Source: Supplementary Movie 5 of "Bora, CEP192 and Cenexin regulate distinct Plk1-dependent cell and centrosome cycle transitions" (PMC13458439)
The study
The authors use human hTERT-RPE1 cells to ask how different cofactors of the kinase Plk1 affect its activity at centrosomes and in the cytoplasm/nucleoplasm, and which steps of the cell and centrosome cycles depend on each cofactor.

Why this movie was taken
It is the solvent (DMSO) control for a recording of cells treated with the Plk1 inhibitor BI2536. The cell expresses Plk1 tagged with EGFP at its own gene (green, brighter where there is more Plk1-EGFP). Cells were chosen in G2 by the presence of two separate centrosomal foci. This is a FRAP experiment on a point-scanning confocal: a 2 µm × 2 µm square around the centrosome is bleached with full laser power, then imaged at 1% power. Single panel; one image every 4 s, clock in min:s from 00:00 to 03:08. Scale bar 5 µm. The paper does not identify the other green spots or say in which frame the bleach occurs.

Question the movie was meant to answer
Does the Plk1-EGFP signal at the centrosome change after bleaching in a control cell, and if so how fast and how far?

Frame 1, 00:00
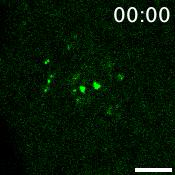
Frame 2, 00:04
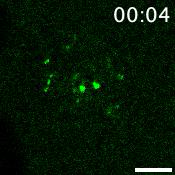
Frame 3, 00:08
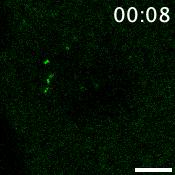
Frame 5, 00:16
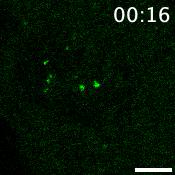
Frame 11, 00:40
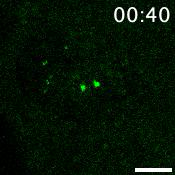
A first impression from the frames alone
Spots and centrosomes turn together, as if the nucleus and its attached centrosomes were slowly rotating. My notes called this small drift, but the displacements are graded. By eye, the lone spot moves about 1.1 µm, the outermost row spot about 0.7 µm, and the near end of the row only about 0.2 µm, all in the same direction and fairly steadily. The weaker centrosome moves about 0.6 µm and the faint spot beyond the stronger centrosome about 1 µm, mostly at right angles to that direction. A uniform stage shift cannot do this. A rigid turn of roughly 7-8 degrees in 3 min, about a point near the near end of the row, fits most of the spots. Inference: the spots probably sit on one body, most simply the nucleus, with the centrosomes carried along. Dynein-driven nuclear rotation is known in other interphase cells. Spots on both sides of the centrosomes turning with the row also suggests that they are nuclear, supporting kinetochores over free vesicles. Turning of the whole cell is an alternative.

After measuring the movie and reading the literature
The G2 nucleus turns; centrosomes move partly independently
While centrosome fluorescence recovered after bleaching in one human cell, a set of Plk1 spots that probably mark the nucleus shifted and turned by about 5.5 degrees in three minutes, and the two centrosomes did not simply ride along but turned further and moved closer together.

What cannot be tested comes first: these movies have no DNA or centromere marker, no z-stack, no unbleached cell and no motor perturbation. Cause and spot identity are therefore inference.

The graded motion itself is real. In this one cell, eight spots away from the centrosomes, spread over about 10 µm, move 0.4 to 1.3 µm in three minutes. A common shift cannot describe them (chi2 248/14); one added rotation brings this to 18/13, and stretch or shear adds nothing. The turn is 5.5 ± 0.4°, less than the reader's 7-8°. Looser measurements give smaller values: 3.9° from the row alone, 3.4° from all automatic tracks including centrosomes and cytoplasm.

The turning body is most simply the nucleus. After the bleach a darker oval appears with the row inside it, and its left rim moves as the spot fit predicts. The spot-derived transform aligns the interior on both sides (0.39 to 0.92 and -0.10 to 0.67) but worsens, modestly, the cell edge and the bottom, right and far cytoplasm. Against this, everything outside the oval taken together registered at -2 to -3°, and the strip above the nucleus follows. A perinuclear shell may turn too. Plk1 is known at G2 centromeres (PMC2263035).

Centrosomes being carried along is only partly right. Their midpoint roughly follows, but the pair turns about 14° and closes from 2.0 to 1.5 µm. In 4 of 4 movies with usable matching, at least one centrosome leaves the spot field by more than twice the fit error; in the siCenexin movie both move against it. Tilt may contribute.

Rotation of the spot field appears in 4 of 6 FRAP movies, in either direction: this one, siControl 11.0°, siCenexin 7.0°, BI2536 2.5°. The siCep192 cell shows none detectable, and the double-depleted cell moves almost by pure translation. Only the main movie was tested against its cytoplasm. With one cell per condition, treatments cannot be compared.

The paper does not report this in the text, Methods or Fig. 2; the review file mentions only minor drift. The reporting summary was not opened and the Supplementary Information PDF was not available. The nearest opened paper, PMC10791920, already cites nuclear rotation in prophase; centrosome congression before envelope breakdown is known (PMC7262599), as is dynein tethering in G2 (PMC2850381). What remains new is a measured G2 case. Dynein is untested.

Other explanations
1. Uniform stage drift (<1%): chi2 248/14. It is a large part of the motion in Movie 4.
2. Scaling from focus change, nuclear deformation or shear (about 3%): scale -0.010 ± 0.007, affine adds nothing. Tilt out of the plane may shorten the centrosome distance; not testable in one plane.
3. Independent spot motion (<1%): permutation p < 0.0001, leave-one-out 0.16 µm.
4. Whole-cell turning (about 5-8%): cell edge and distant cytoplasm do not follow. The first outside registration (0°) was contaminated by the clock; the masked one gave -2 to -3°, which speaks for this rival until split by region.
5. Nucleus plus a cytoplasmic shell turning together (about 30%, compatible with the main reading): top strip follows.
6. Effect of bleaching or imaging light: cannot be tested with two pre-bleach frames. Movies 2 and 4 were also bleached and show little or no rotation, so bleaching is not sufficient.
7. Cytoplasmic vesicles: disfavoured by common rigid motion across about 10 µm, and by Plk1 at G2 centromeres (PMC2263035); not excluded spot by spot.

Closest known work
Nearest opened: PMC10791920 (rotation passages), centrosome positioning in RPE-1 prophase through LINC; says rounding allows nuclear rotation during prophase, citing Nunes et al. 2020 (not found, not opened). Same: cell type, nuclear turning before mitosis. Left as new: only a measured angle in G2 from Plk1 spots, beside centrosomes that do not follow rigidly.
PMC7262599 (passages): U2OS centrosomes congress reversibly and unequally along the nucleus before NEBD. Same: centrosomes approaching, one moving more. Differs: drug-induced; no nuclear rotation in the passages found.
PMC2850381 (rotat passages; abstract): BICD2 recruits dynein to the G2 nucleus and keeps centrosomes tethered; no nuclear-rotation passage found.
PMC10140047 (abstract only): CDK1 and PLK1 act on BICD2 in G2.
PMC2263035 (opened): Plk1 reaches centromeres in G2.
PMC3296292 (opened): no match for rotation.
From memory, unchecked: dynein-dependent nuclear rotation in fibroblasts (Levy & Holzbaur 2008); searches did not return it.

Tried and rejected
Translation, scaling and affine models. Whole-cell rotation. Rim fits: several fail, so rim direction only is used; the lowest-contrast edge band (118-130) also failed. First outside registration discarded for clock leakage, repeated with masks and by region. FR2 jumped onto the lower-right spot and was dropped. Faint spots beside the centrosomes kept out of the main fit because of crowding; including them worsens the fit but not the angle. Outlier removal in the automatic tracking favours coherence; all-track values are smaller and are reported. Movie 1 centrosome matching is poor (0.3-0.5 µm) and not used; Movie 6 pair assignment is uncertain and not used. A treatment effect of Cep192 depletion: not claimed, one cell each.

